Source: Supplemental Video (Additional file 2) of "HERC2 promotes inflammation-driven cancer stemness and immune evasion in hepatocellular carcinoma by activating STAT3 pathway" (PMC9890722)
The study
The authors study HERC2, a giant E3 ubiquitin ligase, in inflammation-related liver cancer, using liver cancer cell lines, HEK293T cells and mice. They examine its relation to JAK2/STAT3 signalling and to PTP1B, an ER-anchored phosphatase that can dephosphorylate JAK2.

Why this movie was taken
To follow PTP1B in living cells with and without added HERC2 after the inflammatory cytokine IL-6. HEK293T cells express PTP1B-mCherry (red) and Sec61β-GFP (green, an ER membrane protein); overlap looks yellow to orange. Left panel: mock plasmid; right panel: HERC2 plasmid. Both received 50 ng/ml IL-6 and were imaged live immediately by TIRF (as stated by the authors), every 40 s for 10 min. Printed clocks run from 00:00 to 10:00 (min:s). The file has many more frames than the stated time points; how it was assembled is not stated. No scale bar is visible in the frames supplied.

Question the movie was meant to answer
Does the distribution of PTP1B relative to the ER marker and the cell edge change after IL-6, and does it differ between mock and HERC2 cells?

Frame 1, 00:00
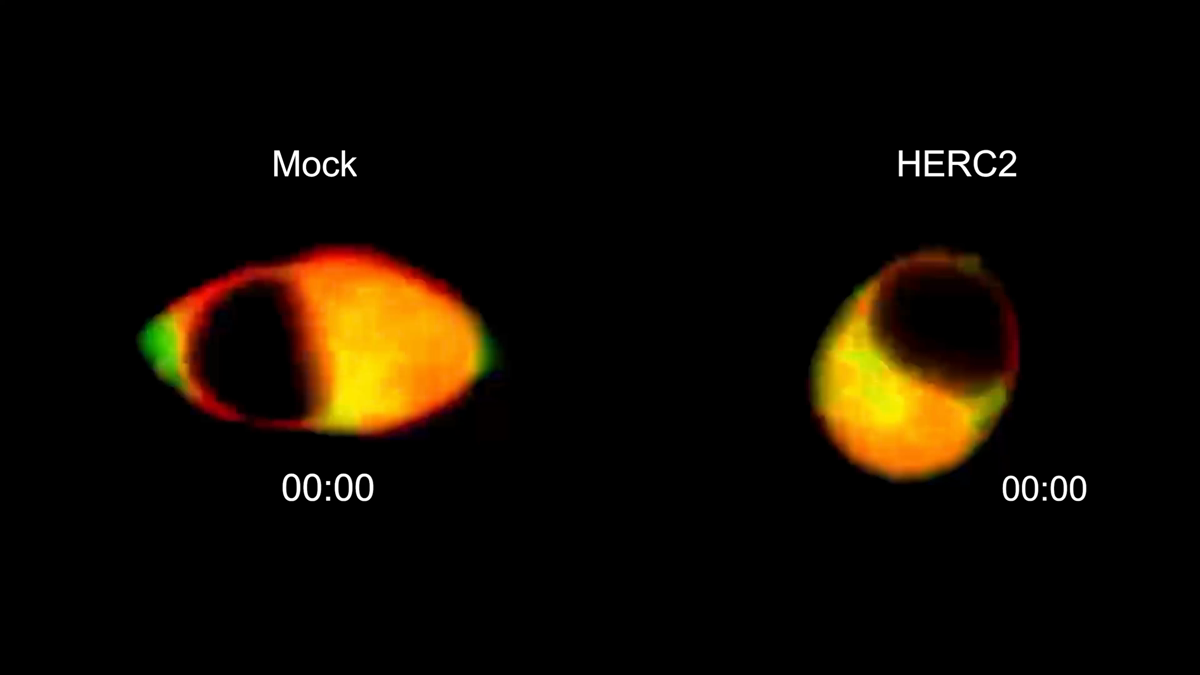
PTP1B is a phosphatase held in the ER membrane by its C-terminal tail, with its catalytic domain facing the cytosol. When IL-6 engages its receptor and gp130 at the plasma membrane, associated JAKs, including JAK2, phosphorylate the receptor and STAT3. PTP1B can restrain this by dephosphorylating JAK2, but only where ER and receptor complexes meet, for instance where ER lies close to the plasma membrane. The experiment asks whether IL-6 shifts PTP1B relative to the ER, marked by Sec61β, and whether extra HERC2 alters that.

At the start, both cells hold most of their PTP1B and Sec61β together in a cytoplasmic mass beside a dark, unlabelled region, probably the nucleus, which excludes ER membrane. The overlap fits PTP1B's ER anchorage, though individual tubules are unresolved. The mock cell already has a PTP1B-rich border along much of its edge and around the nucleus, while Sec61β dominates at its two tips. The HERC2 cell, rounder, has only a faint PTP1B-weighted rim outside the nucleus and Sec61β-richer patches near it. Such a clear nuclear void is unusual for TIRF, so edge signal cannot be assigned to the plasma membrane rather than nearby ER. With one cell each, these starting differences may reflect expression or shape and serve only as baselines.

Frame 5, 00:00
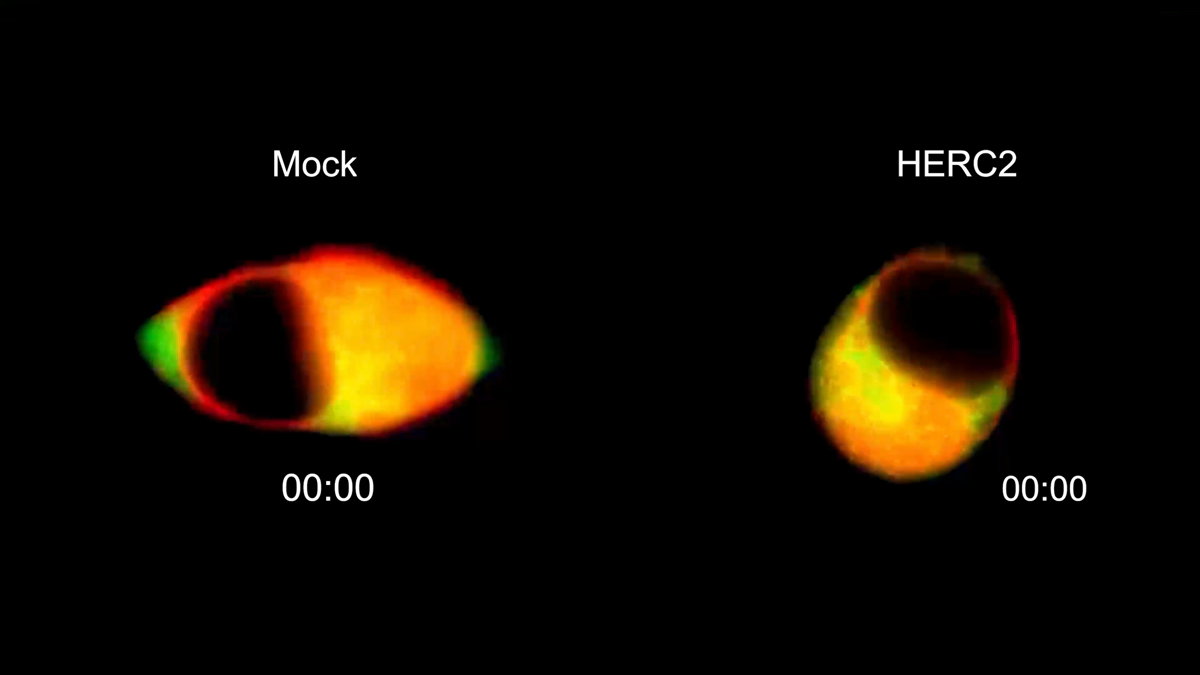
Neither cell has redistributed PTP1B or its ER yet. In the mock cell the PTP1B-rich border and the Sec61β-dominated tips stay in place, and the HERC2 cell keeps its mixed cytoplasmic mass and faint rim beside the probable nucleus. Both clocks still read 00:00, so these frames most likely repeat one time point. The slight sharpening of the edges is then a video effect, not PTP1B moving, and the lack of change cannot be read as a lack of response to IL-6.

This does fix the baseline: the mock cell's PTP1B-weighted border is already there at the first recorded time point, so its mere presence later would not show recruitment by IL-6. In other cells, gp130-linked JAKs become phosphorylated within minutes of IL-6 addition, so any related PTP1B shift would have to appear as the clock advances, as a change in each cell's border relative to its own Sec61β.

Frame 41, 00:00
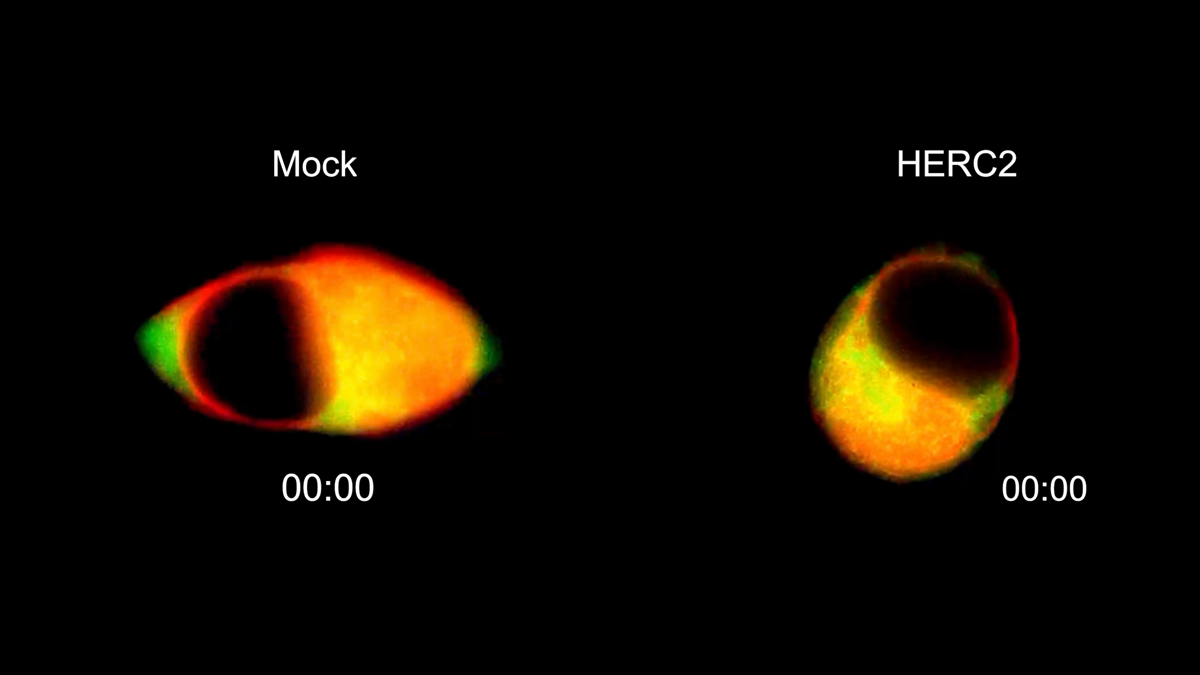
Neither cell has measurably responded yet: PTP1B and Sec61β keep the same distribution in both, and the clocks have not advanced, so this is still the baseline and says nothing about how fast IL-6 acts. The fine grain now visible in the cytoplasm comes from the video's rendering of a held image and should not be read as ER breaking into vesicles or PTP1B clustering.

The mock cell's PTP1B-weighted band also lines the cytoplasmic side of the probable nucleus, fading gradually into the void. The nuclear envelope is continuous with the ER, so PTP1B could reside there, and a sloping nuclear surface would give such a fade. Sec61β would be expected in the same membrane, however, so its weaker share may reflect unequal expression or channel scaling rather than a PTP1B-specific compartment. PTP1B excess at the cell's outer border therefore cannot, by itself, be taken as delivery to JAK2.

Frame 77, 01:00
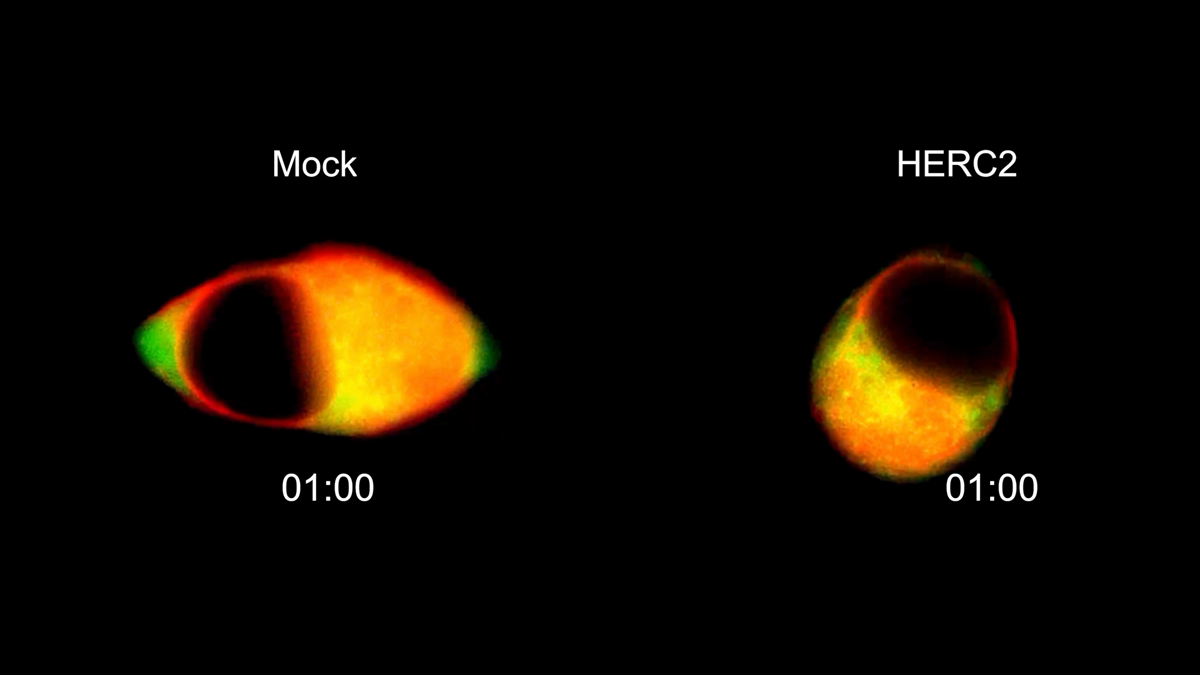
The ER has rearranged slightly in both cells within about the first minute of IL-6, but PTP1B has not moved selectively to the cell edge. In the HERC2 cell, the Sec61β-rich patches beside the probable nucleus and along the adjacent flank now blend more with PTP1B, while its thin border stays much as it was. In the mock cell, mixed signal reaches a little further into the Sec61β-dominated tip beside the nucleus, and the PTP1B-weighted border persists.

ER membranes slide and reconnect within seconds in other cells, so mixing on this scale needs no cytokine signal; a small focus shift or GFP fading faster than mCherry could also contribute. Because both cells change modestly, HERC2 cannot yet be credited. The shift appears as one step before the clocks leave 00:00, so image and clock are not strictly synchronised, and its timing is known only to roughly a minute.

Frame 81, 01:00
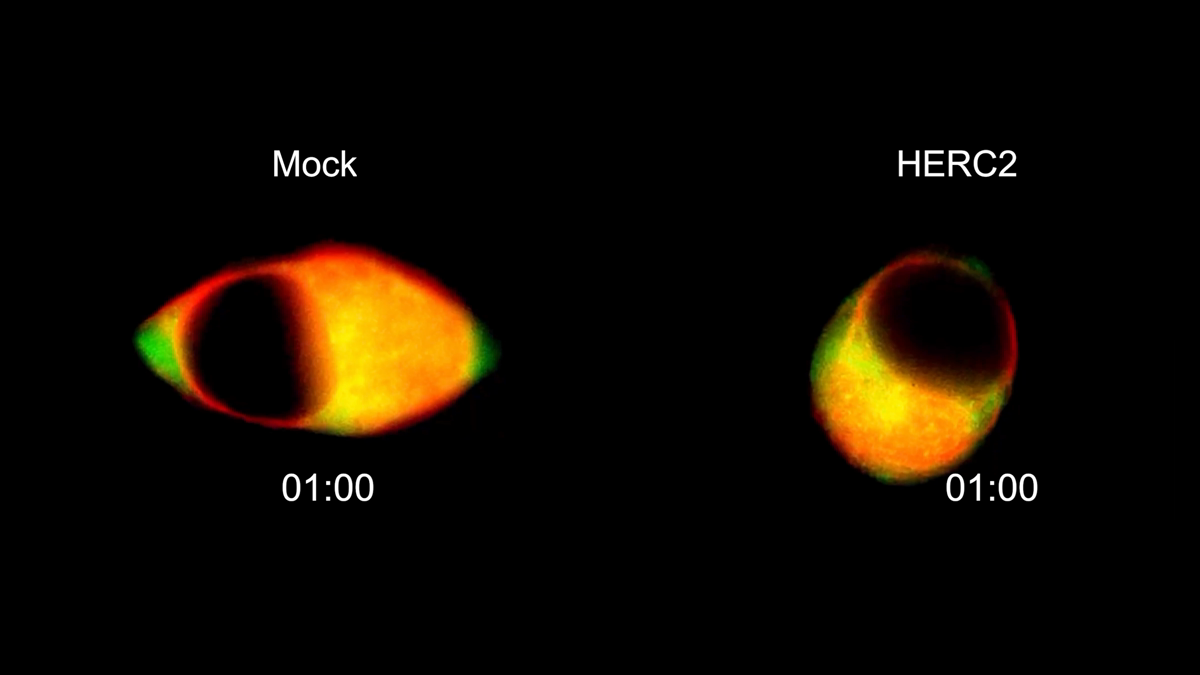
The ER in both cells has rearranged again, while the cell outlines barely change and PTP1B does not build up along the edge. In the HERC2 cell, Sec61β now dominates a broader, smoother strip of the flank beside the probable nucleus. A thin PTP1B-containing strand lies just inside it, and the mixed mass next to the nucleus has shifted toward Sec61β. The PTP1B-weighted rim on the far side of the nucleus is little changed. In the mock cell, mixed signal reaches slightly further into the nuclear-side tip, and the PTP1B-weighted border keeps its thickness where cytoplasm is squeezed between nucleus and cell edge.

Both proteins probably moved with sliding ER membrane, although a small focus change could also alter their balance. Neither cell therefore gives a sign of edge enrichment in this step. The change is again a single step under an unchanged clock, probably the next 40 s sample, so its speed cannot be read.

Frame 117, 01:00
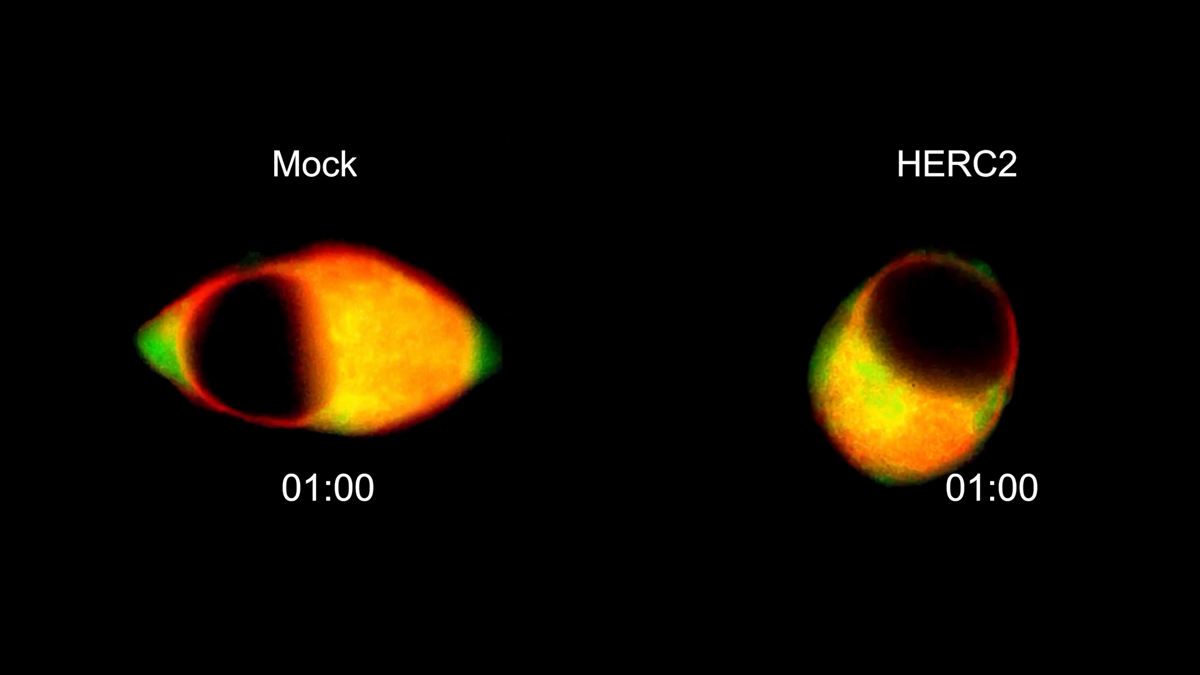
The HERC2 cell's ER has reorganised again, more than the mock cell's, and its PTP1B-weighted rim beyond the nucleus brightens slightly without PTP1B collecting along the rest of the edge. The Sec61β-dominated flank strip keeps its width, while the PTP1B-containing strand just inside it blurs into mixed signal, so that strand was a passing ER arrangement rather than a lasting compartment. Sec61β-richer patches now lie deeper in the cytoplasm near the nucleus.

In the mock cell, the main cytoplasm becomes slightly more even, mixed signal holds its ground in the nuclear-side tip, and the PTP1B-weighted border is retained.

Sheets and tubules carrying both proteins probably slid through the imaged layer. The rim gain is only about a tenth and local, where nuclear envelope and plasma membrane cannot be told apart. The larger change in the HERC2 cell may reflect its shape or expression level, so it is not yet evidence for HERC2 action. It again arrives as one step, probably the next 40 s sample, with the clock lagging.

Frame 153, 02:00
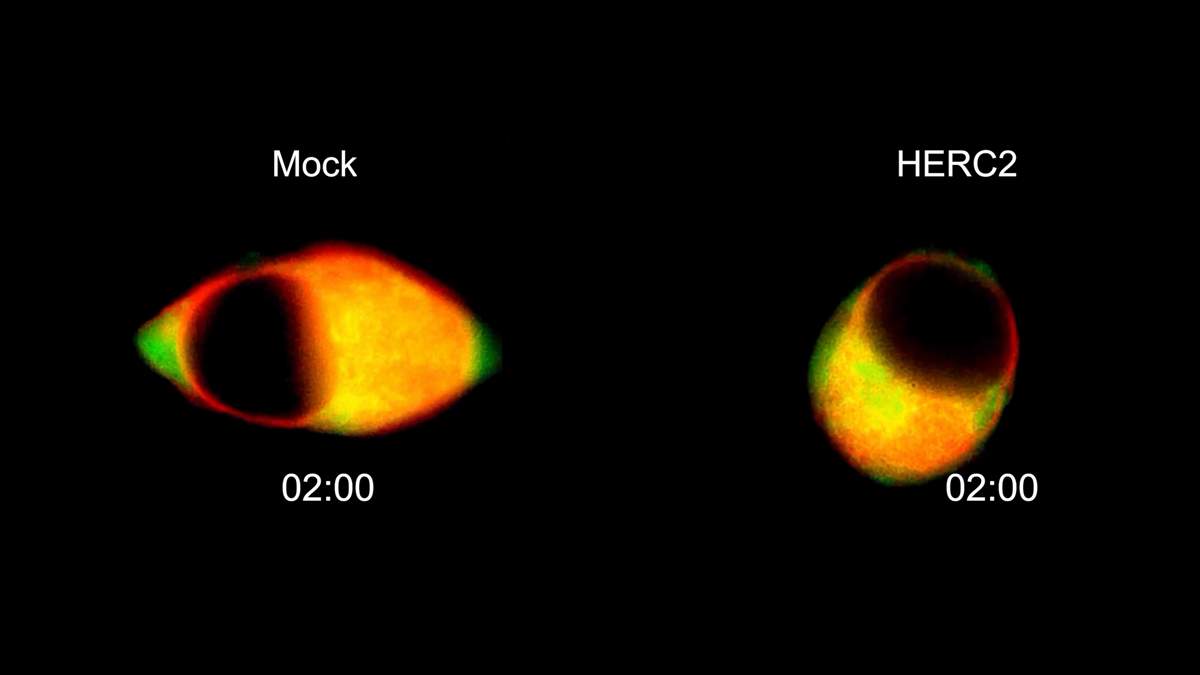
Neither cell has redistributed PTP1B or its ER over this interval. In the mock cell, the PTP1B-weighted border, the fading band along the probable nucleus and the Sec61β-dominated tips are all retained. The HERC2 cell keeps its Sec61β-richer patches near the nucleus and its thin PTP1B-weighted rim beyond it. ER that had just been shifting would be unlikely to hold even its fine pattern for a full minute, so this is probably one held image under a new clock rather than a real pause.

Three image steps at 40 s would reach 2 min, so the clock has probably caught up with the last rearrangement. A clock showing only whole minutes would explain much of the mismatch that earlier notes called poor synchrony. On that reading, roughly the first 2 min of IL-6 bring modest ER rearrangement in both cells, but no clear PTP1B recruitment to the edge and no difference attributable to HERC2.

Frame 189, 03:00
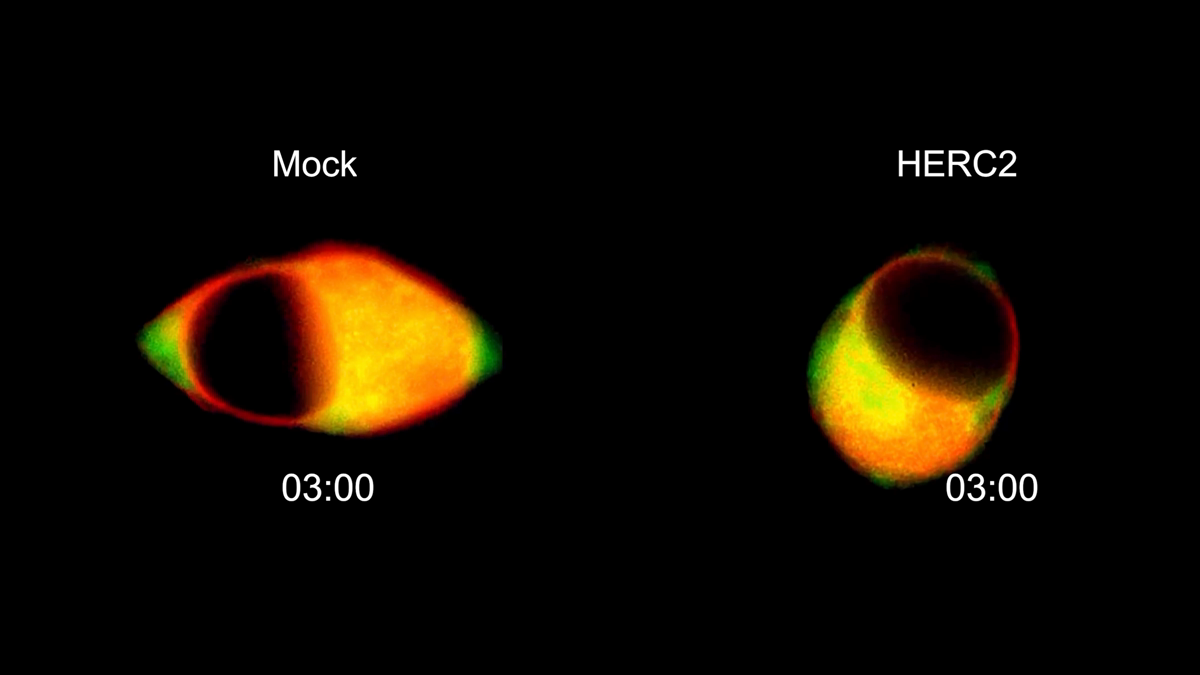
The HERC2 cell's ER has become more regionally sorted by about the 2:40 sample, still without PTP1B gathering along the cell edge. Sec61β now weights the cytoplasm from the flank to the nucleus, where its earlier distinct patches have merged into a diffuse zone, and the Sec61β-dominated flank strip widens by more than half. Cytoplasm away from that flank stays PTP1B-weighted. Both proteins remain broadly mixed, and the PTP1B-weighted rim beyond the nucleus dims back toward its starting level, so its small rise at the last sample was transient.

In the mock cell, the band along the nucleus fades a little more broadly, Sec61β falls slightly in the adjoining cytoplasm, and the Sec61β-dominated tips remain.

The two ER proteins may be unevenly spread in connected membrane that is sliding, but height or focus changes could shift their balance too. The HERC2 cell again changes more, as it did earlier, yet a single cell cannot tie this to HERC2. The change is one step followed by a held image, so the later stillness is not a pause in ER movement.

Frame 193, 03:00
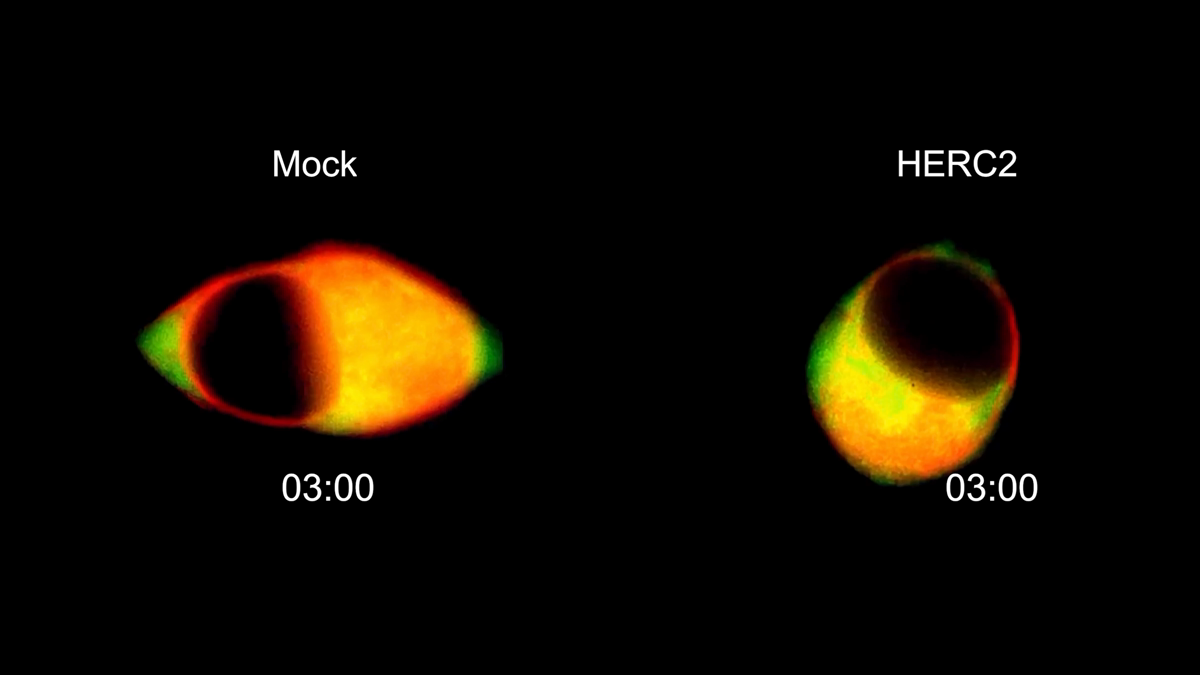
The HERC2 cell's ER moves further toward Sec61β, and at the same time its PTP1B-weighted rim beyond the nucleus strengthens by about a third. The Sec61β-weighted zone beside the probable nucleus does not shrink: it holds its extent, with a short streak and a compact patch standing out within it, and the flank strip widens slightly. Cytoplasm farther from the flank, which had leaned toward PTP1B, also gains Sec61β, so the cell becomes less sharply sorted because Sec61β has spread, not because it has retreated.

The rim gain is the clearest edge change so far in this cell. It is limited to the side beyond the nucleus and accompanies a rise in Sec61β through the rest of the cell and at the neighbouring outer edge. A change in cell height or focus could brighten both together, so recruitment to receptor-bound JAK2 is not required.

In the mock cell, the cytoplasm evens out, the nuclear-side tip keeps its Sec61β excess, and the PTP1B-weighted border holds. This is probably the 3:20 sample, which fits a clock showing only whole minutes.

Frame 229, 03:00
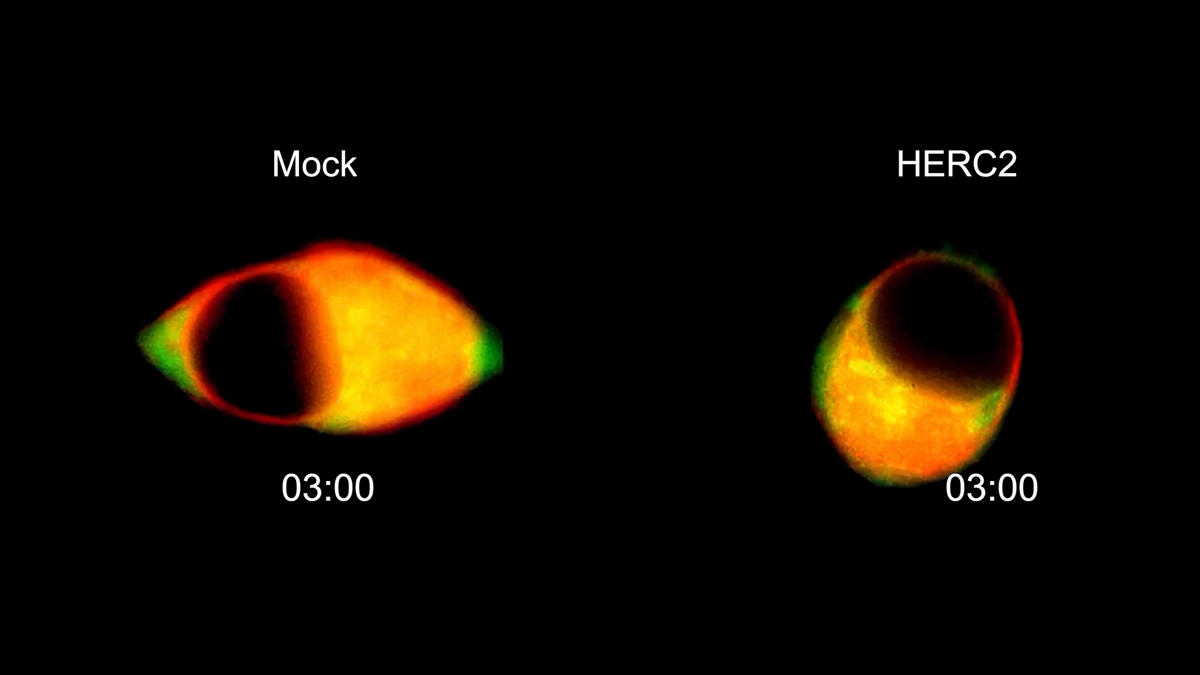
The HERC2 cell's ER now reads as more PTP1B-weighted through nearly the whole cytoplasm, without PTP1B building up along the cell edge. The streak and compact patch beside the probable nucleus keep their positions but lose their Sec61β excess, and the Sec61β-dominated flank narrows. Because these landmarks stay in place while the balance shifts around them, a broad drop in Sec61β signal relative to PTP1B explains this better than membrane sliding alone. GFP fading or a change in focus or cell height could cause it. Fading alone would not explain the swing toward Sec61β near 2:40.

The HERC2 cell and its nucleus also shift slightly together away from that flank, which favours a small change in position or attachment. Its rim beyond the nucleus stays PTP1B-weighted.

The mock cell changes less: mixed signal enters its nuclear-side tip, and its border persists. This single step is probably the 4:00 sample, and it does not show PTP1B moving toward JAK2.

